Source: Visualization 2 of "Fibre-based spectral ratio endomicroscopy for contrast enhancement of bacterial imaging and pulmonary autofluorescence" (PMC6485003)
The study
The authors built a low-cost widefield fluorescence endomicroscope using an 8100-core imaging fibre, passed through a bronchoscope into the alveolar region of a whole, ventilated ex vivo human lung. One blue LED (470 nm) excites everything; emission is split at 605 nm into short and long channels, compared core by core.

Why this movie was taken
It accompanies still images of lung tissue imaged before and after Pseudomonas aeruginosa, pre-labelled with a green-emitting probe (NBD-PMX), were delivered through a capillary beside the fibre. The file is not labelled before or after, so which stage it shows is not certain. Lung tissue is itself autofluorescent. Single panel: colour is the short:long ratio, clipped from 0.30 (magenta) to 0.40 (yellow); brightness is fluorescence intensity. Axes are pixels; the roughly square field is the fibre face, about 450 µm corner to corner. Values between cores are interpolated. Acquisition was 10 frames per second; no clock is shown. The two channels are taken in sequence, so rapid movement can cause artefacts.

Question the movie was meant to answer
Can spectral ratio help tell labelled bacteria from lung autofluorescence, and how are ratio and intensity distributed across the field over time?

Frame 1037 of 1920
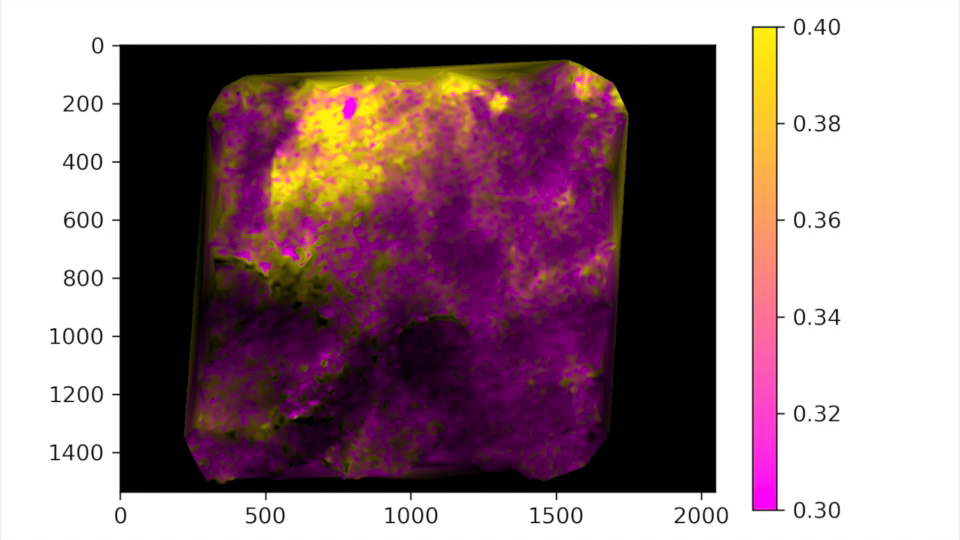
The distal human lung is a foam of alveoli whose thin walls hold elastin and collagen that stretch and recoil with each breath. Here a ventilator drives the breathing, and the fibre tip pressed against the walls sees them move. In other lungs, blue light makes these fibres autofluoresce (PMC6363193, PMC7202624). Pseudomonas carries NBD-PMX, whose polymyxin part binds lipid A in the outer membrane (PMC13669591). The title just shown says labelled Pseudomonas is now present (Figure 6 Row 4). The three baseline recordings before it stayed at the low end of this scale whenever the wall was still, and in one of them, replotted on a finer scale, nearly all the tissue lay below about 0.21, strands included.

At this moment about a fifth of the tissue exceeds a ratio of 0.36, and one intense region about 100 µm across has a sharp edge on one side. No still baseline view held anything like it. Label is therefore the better reading, probably many bacteria out of focus together in fluid or against a wall, or probe shed from them, although this is a different patch of tissue and unusual matrix cannot be excluded. Inside it sits a low-ratio spot roughly 10 by 17 µm, possibly a macrophage or a core artefact. Dim areas, one rounded and about 50 µm wide, are probably airspace or tissue away from the tip. No single bacterium is resolved.

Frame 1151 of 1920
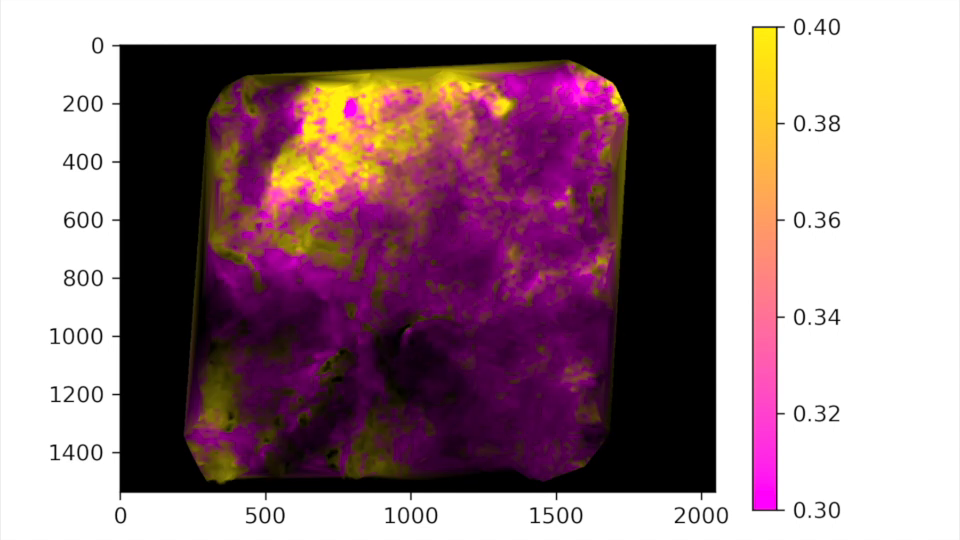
The lung wall lies still against the fibre for just over a second, jolts and resettles within a few tenths of a second, rests for about another second, then shifts more strongly and is still settling. Ventilator-driven stretch and elastic recoil could do this, though a nudge of the fibre would look alike. During each shift the ratio breaks into adjoining very high and very low patches, as expected when tissue moves between the two sequential exposures. Unlabelled baseline lung did the same: one abrupt displacement briefly raised the ratio over about 13% of the view. These patches are therefore not spectral changes.

The large high-ratio region comes back to almost the same place, which favours label held on or trapped against the wall over freely drifting bacteria. The low-ratio spot also keeps its position, so the core artefact now looks likelier than a macrophage. The mottling in the dim tissue fades at rest, so it was probably motion too.

While the tissue was still, a tiny high-ratio point showed in the dim wall, a candidate bacterium at most; it is not recognisable now.

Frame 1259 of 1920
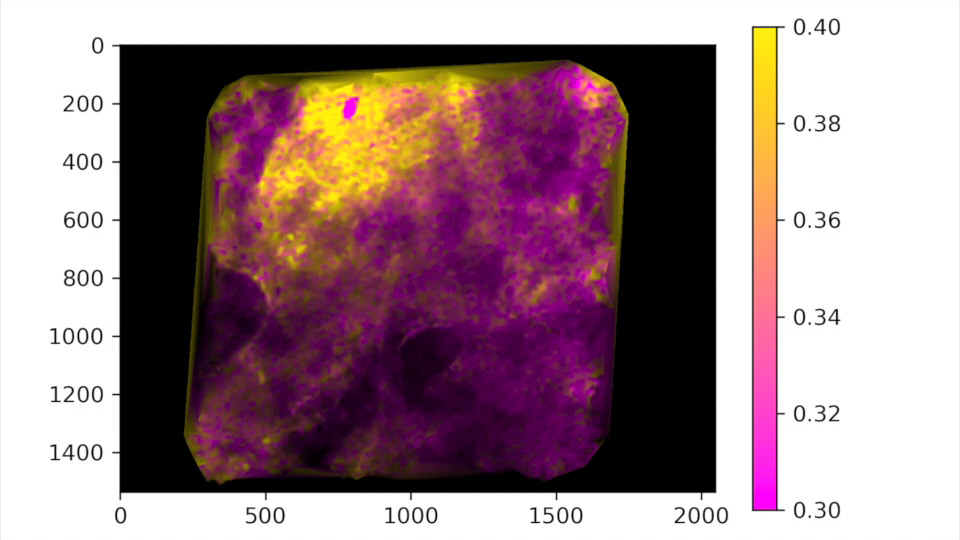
The lung wall finishes its movement and then rests almost motionless against the fibre for a little over two seconds. Midway, much of the tissue dims, probably lifting from the tip, and then refills the view as a blurred low-ratio sheet. Intensity changes between the two exposures could produce that ratio, so it says little about composition.

At rest the wall is clearer: two dark, rounded hollows, probably alveolar openings, have thin curved rims, consistent with the elastin-rich rings known from other lungs. The large high-ratio region returns with its sharp edge and keeps nearly the same ratio it had before the movement, so NBD bleaching or probe loss is not evident over about seven seconds. One image breaks the pattern: the region drops to a lower ratio while the dim tissue beside it rises, then both recover within a tenth of a second or so. The wall does not move then, so this is probably a brief exposure mismatch rather than a change in the label. The low-ratio spot held its place even as the tissue moved, strongly supporting a core artefact.

Beside that region, a cluster of high-ratio points about 20 µm across holds its place while the wall is still. Attached labelled bacteria fit, since baseline strands stayed low in ratio, but each point is near core size, too coarse to show a cell's shape.

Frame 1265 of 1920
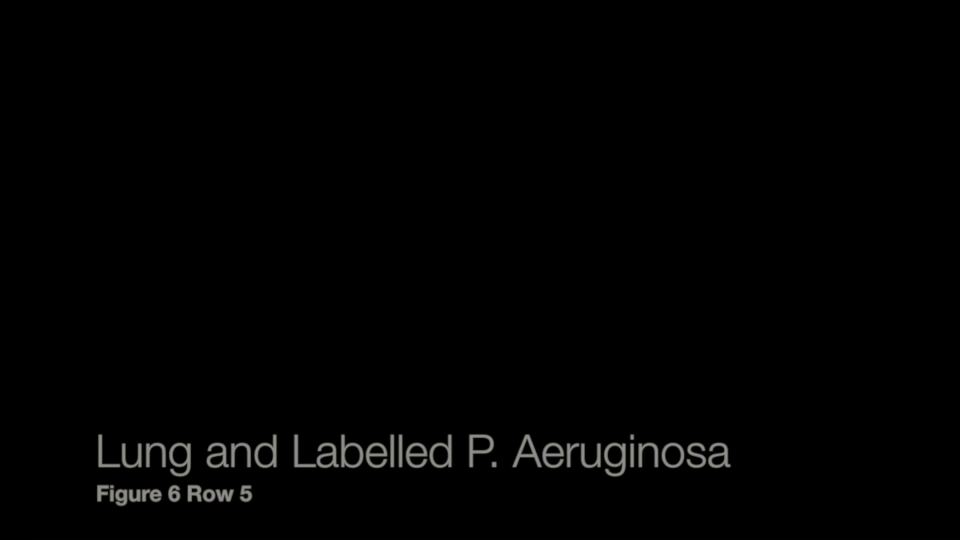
No lung or bacteria are visible here: the tissue sequence ends and a title announces "Lung and Labelled P. Aeruginosa" again, now Figure 6 Row 5. The loss of fluorescence is an edit, not a response of the tissue.

The title matches the one that opened the sequence just ended, so both are recordings of lung with labelled bacteria, and the unlabelled comparison is the three baseline recordings before them. Those stayed low in ratio while still, including their strands, whereas the last recording held about a sixth of its view above 0.36 at rest. That contrast makes labelled Pseudomonas, or probe shed from it, the likelier source of the large high-ratio region, although the sites are not matched.

The region is far larger than a bacterium a few micrometres long, which would cover about one core. It could be many bacteria blurred together by widefield light, so it marks where label is abundant rather than showing cells. More specific evidence would be small, bright, high-ratio points standing out from a low-ratio wall.

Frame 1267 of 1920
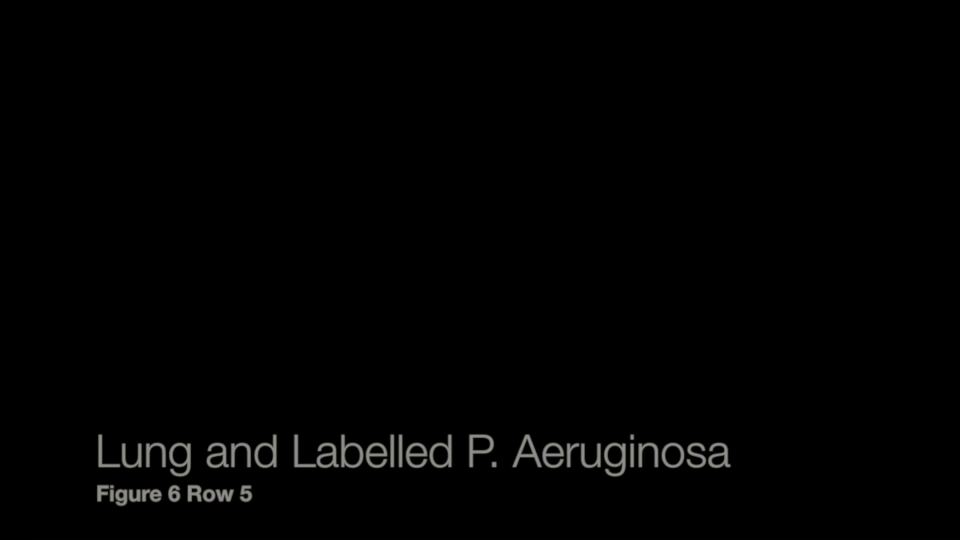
The lung and the labelled Pseudomonas are still out of view, because the title card is unchanged and no fluorescence is being shown. Nothing new can be said about the tissue or bacteria over this interval, and labelled material remains the likelier source of the high ratio in the last recording.

The break does limit the comparison to come. How much time it spans is not shown, and the ventilated wall may rest differently against the fibre afterwards, so a new bright region could simply be a different patch of lung. Because the bacteria were labelled before delivery, any signal from them should arrive with the cells rather than develop slowly as probe binds, although some NBD-PMX could probably come off and stain other material.

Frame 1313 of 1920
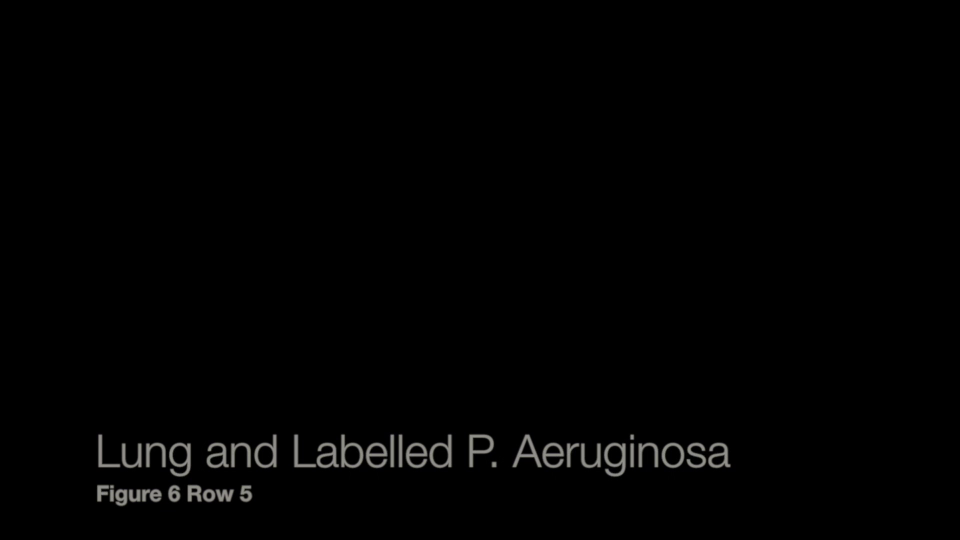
The lung and the labelled Pseudomonas remain out of view, because only the title shows, and its brightening and fading is editing rather than fluorescence. The tissue and bacteria therefore give no new evidence over this interval.

The title says that both sources should be present in what follows, as in the recording before it, but not which signal belongs to which. Movement may help separate them: bacteria suspended in the delivered fluid would probably drift independently of the wall, whereas elastin and collagen, or bacteria stuck to them, should stretch and return with each breath.

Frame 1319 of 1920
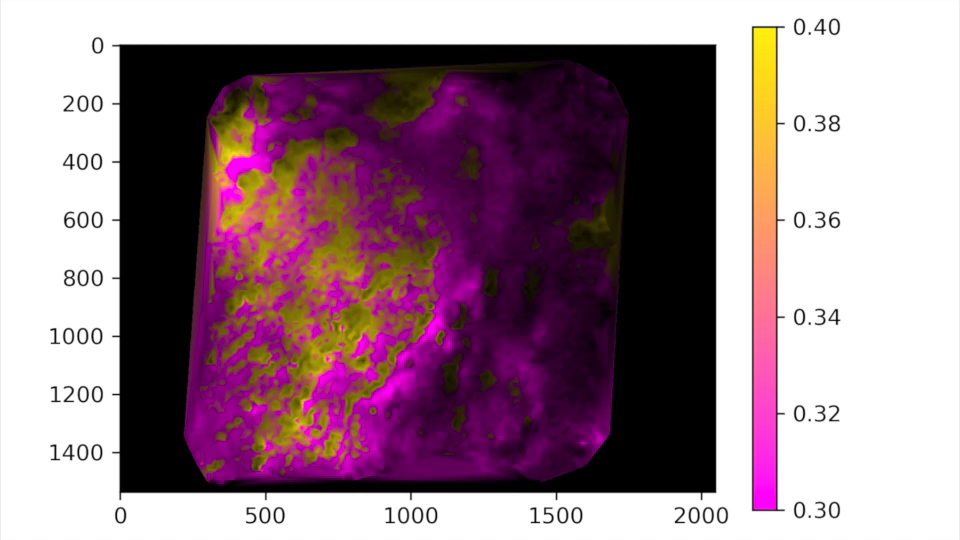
The lung is back in view, in a second recording whose title says labelled Pseudomonas is present, and the wall against the fibre is probably moving. A mottled area of roughly 185 by 265 µm mixes very high and very low ratios in patches about 7 to 25 µm across, many drawn out in one oblique direction. A bright low-ratio band borders it, beyond which the tissue is dim and probably farther from the tip. Abrupt alternation like this, with few intermediate ratios, is what displacement between the two exposures gave earlier, so it need not mark bacteria.

Dense or aggregated bacteria, or shed NBD-PMX on the wall, could also raise the ratio. Yet the high-ratio patches are no brighter than their low-ratio neighbours and span several cores, so they are not the separate bright points I proposed as evidence. Patches that persist once the wall rests would favour label over motion.

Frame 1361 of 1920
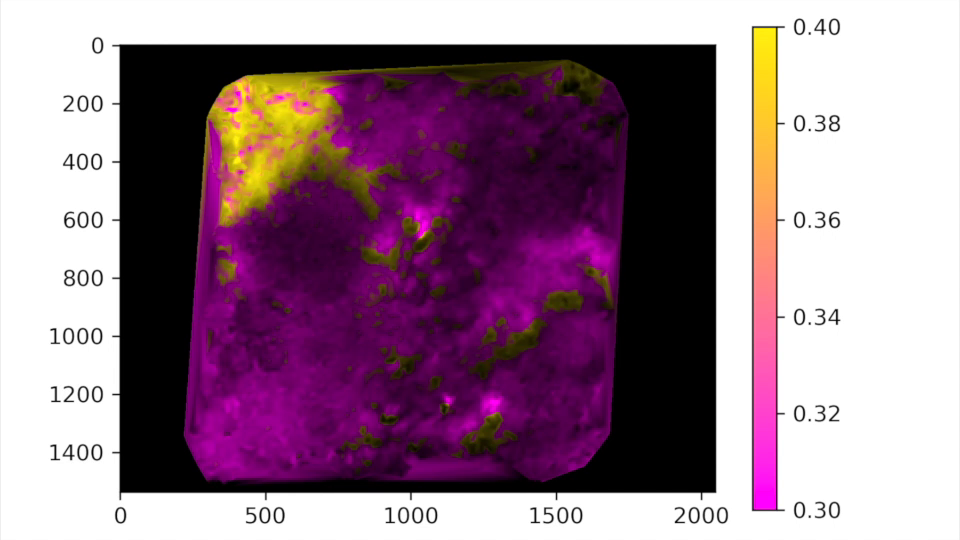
The lung wall slides across the fibre tip, probably as the ventilated tissue changes volume. Before the slide, the mottled area merged into a more continuous high-ratio sheet. That points to a genuinely elevated ratio, from labelled bacteria, shed probe or unusual matrix, underneath the motion artefact. A brief darkening and ratio reversal follow, probably from rapid tissue movement or failed channel alignment, and a different patch of wall lies beneath the tip.

In this new patch, a bright low-ratio spot, a dark hollow and other features travel together by roughly 50 to 70 µm in about half a second. At more than 100 µm per second, the tissue crosses at least one core between the two exposures. Shared movement favours a tissue sheet over independently drifting bacteria, though fluid flow could also carry particles together. Dim high-ratio patches trailing the spot are best explained by this displacement, as in baseline lung during an abrupt shift.

One intense high-ratio region, about 100 µm across, stays largely at the edge of view, its border moving only about 20 µm. It stays bright and high in ratio while its border moves little, so motion alone does not explain it. Label-rich fluid or clustered bacteria near the tip fit best, although matrix remains possible; no single bacterium is resolved.

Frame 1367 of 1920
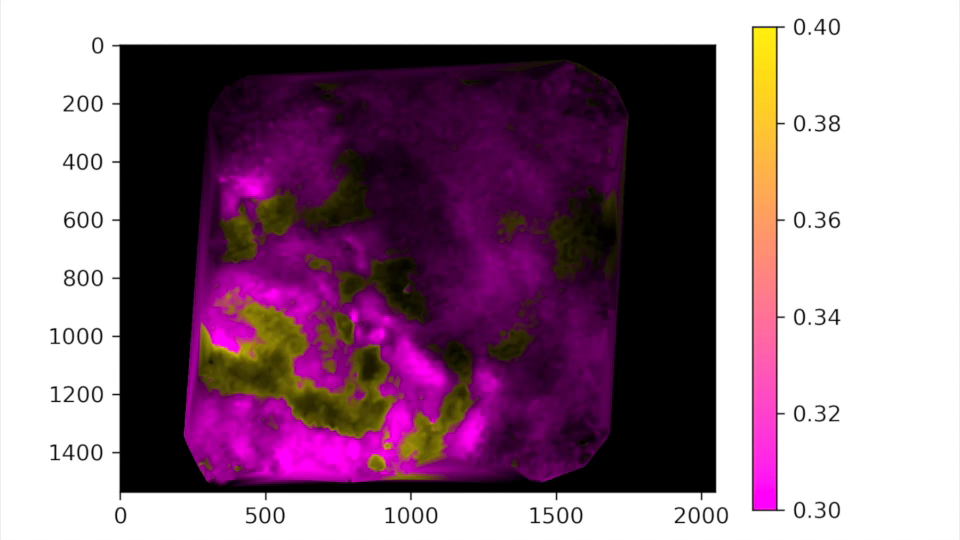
The lung wall jumps quickly beneath the fibre tip, within about two acquired images or 0.2 s, probably because a ventilator breath or a slip of the fibre brings different tissue into view. Midway, the tissue splits into a dim high-ratio half and a bright low-ratio half, and the rounded hollow turns into a low-ratio disc about 75 µm wide where it had just lain. One exposure probably still recorded the old patch while the other caught the new one, and the channels also appear misaligned, so this split is not spectral.

The intense high-ratio region is then gone, too abruptly for gradual bleaching or probe loss. It probably left with its tissue, but label-rich fluid could have been swept away; reappearance after the breath would favour attachment. The new patch has bright low-ratio tissue beside dim high-ratio bands, one about 145 µm long, which fit continuing motion better than concentrated bacteria.

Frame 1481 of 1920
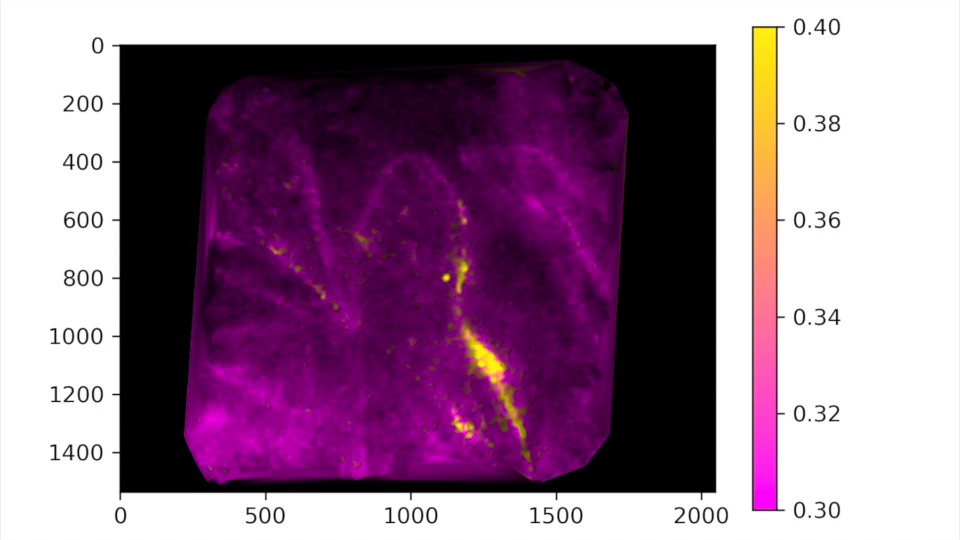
The lung wall settles, then jumps, and a different patch comes to rest against the fibre and stays nearly still for about two seconds, drifting only slightly. As the first patch slows, its broad high-ratio bands break up and fade, supporting motion, but one compact high-ratio spot roughly 20 to 25 µm across stays with the wall for over a second, as label clumped on it would.

In the new patch, fine low-ratio strands, one arching about 70 µm across, are probably elastin-rich rims of alveolar openings. Along one limb of that arch runs a bright high-ratio streak, beaded above and thickening below, with a cluster about 20 µm across and a lone point about 6 µm wide nearby. These stay put at rest, while the dim high-ratio specks around them become sparse.

The other strands, and most of the arch's other limb apart from a dim patch at its foot, stay as low in ratio as the strands of baseline lung. Labelled Pseudomonas gathered along the wall is therefore the stronger reading, perhaps adherent or trapped in a fluid-filled crease. Shed NBD-PMX could look similar, matrix unlike its neighbours is less likely, and single cells are not resolved.

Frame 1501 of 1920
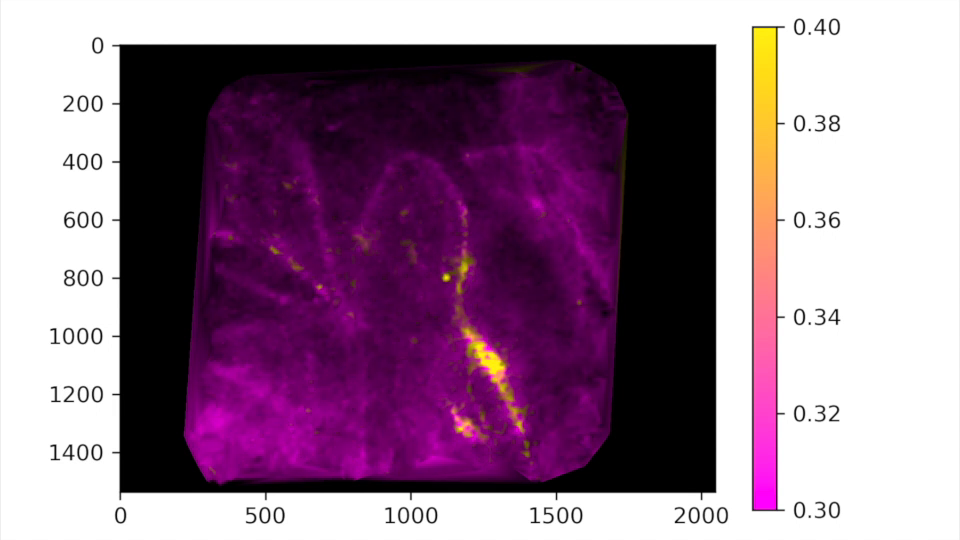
The wall stays at rest, and the high-ratio material keeps its place on it for about another 0.7 s. The streak, the cluster and the lone point hold position relative to the arch, with no clear loss of signal, so bleaching or probe loss is not evident. Swimming or flow-carried Pseudomonas would probably have shifted by several cores. Brownian motion alone might move a cell only a micrometre or so, below what the cores resolve, so stillness does not prove adhesion; the next breath would test that better.

Dim high-ratio specks still come and go. Most are probably noise around the ratio cutoff in weakly fluorescent tissue, but some keep recurring in a broken line along a second strand, about 90 µm long. Sparse labelled bacteria along that wall could do this, as could native matrix with an intermediate ratio.

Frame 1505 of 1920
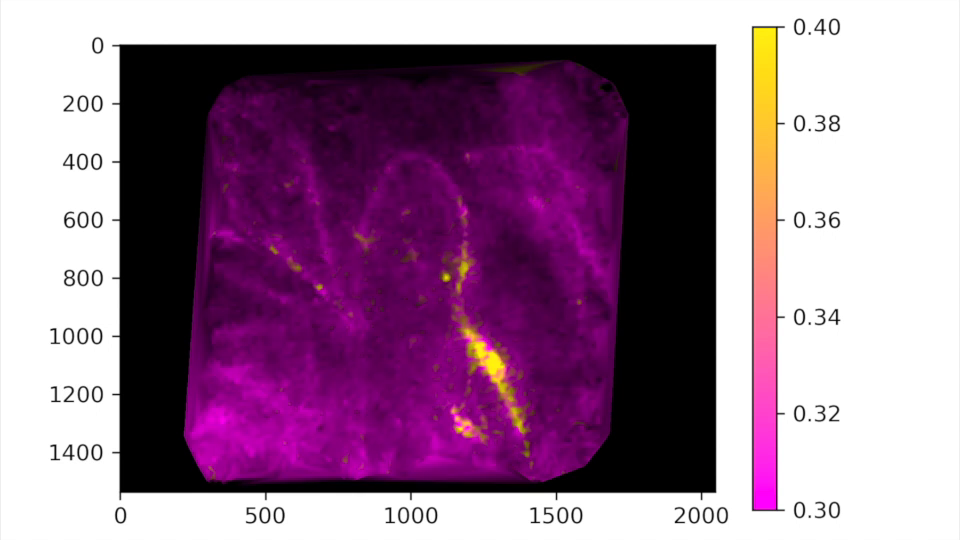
The wall stays at rest for only one or two more acquired images, under 0.2 s, and the high-ratio streak and cluster hold their places. The lone point stays put too, but begins to dim. That is too short to test adhesion, bleaching or bacterial growth.

Three small foci spaced about 20 to 25 µm apart keep the same positions along the second strand, while specks in the dim tissue between strands change from one moment to the next. That persistence argues against random noise for these foci. Sparse Pseudomonas on the wall remains possible, but so do native matrix and a fixed bias in individual cores; foci that travel with the strand at the next breath would exclude the core bias.

The foot of the arch's other limb carries a dim patch about 15 to 20 µm wide whose ratio hovers between intermediate and high. Overlapping matrix or a little label could do this, so the contrast between the two limbs is real but not absolute.

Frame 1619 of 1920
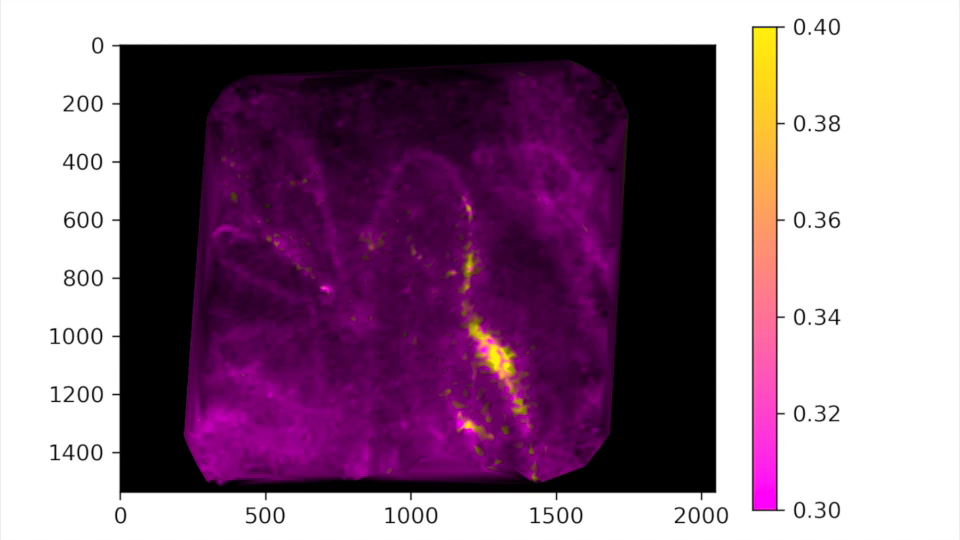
The wall stays pressed against the fibre for nearly 4 s more, creeping roughly 5 µm, a little over one core spacing, without an obvious breath. The high-ratio streak and cluster go with the arch, and the streak keeps its ratio, so neither a fixed core bias nor steady probe loss explains them. Adherent or trapped labelled Pseudomonas still fits best, with unusual matrix less likely.

The smallest sources behave differently. The lone point fades from view, reappears about 4 µm away at a low ratio, climbs through intermediate to high and stays bright for about 2 s, then fades and reappears about 3 µm farther on at an intermediate ratio. Its steps add up to about the distance the wall creeps, in roughly the same direction. A source smaller than a core, riding on the wall and passing from one core to the next, explains this best; a tethered cell jiggling or shifting focus is possible. The lowest focus on the second strand turns from high to low ratio while becoming brighter. Probe loss is less likely, since the lone point's ratio goes both ways.

These points are therefore real small sources on the wall, but their ratio is not reliable enough to identify single bacteria.

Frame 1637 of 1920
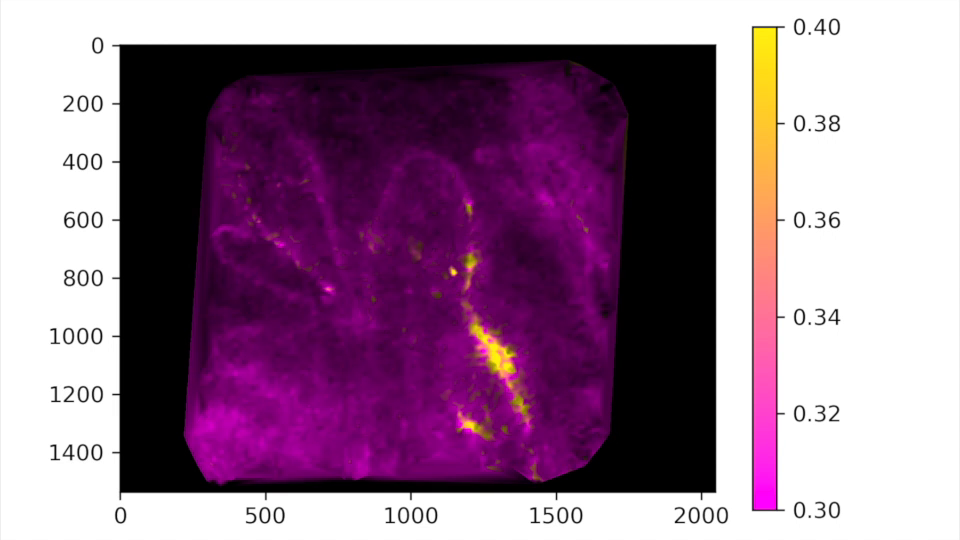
The wall stays at rest for another 0.6 s, shifting by a core spacing or less, while the small source beside the streak, probably the former lone point, recovers. It goes from dim to bright at an intermediate ratio, then jumps to a high ratio by the last few images, without moving from the core it had just reached. The recovery argues against bleaching or permanent probe loss having caused its earlier fading.

A labelled Pseudomonas, or a few together, riding on the wall and coming squarely under a core could do this. So could an elastin fragment sampled differently by the two exposures, so the point is a better candidate but not an identified bacterium.

The lowest focus on the second strand remains bright but low to intermediate in ratio, so small bright sources need not share one spectrum. The streak and cluster persist, their beads redistributing by about a core, which fits slow creep better than bacteria spreading or growing.

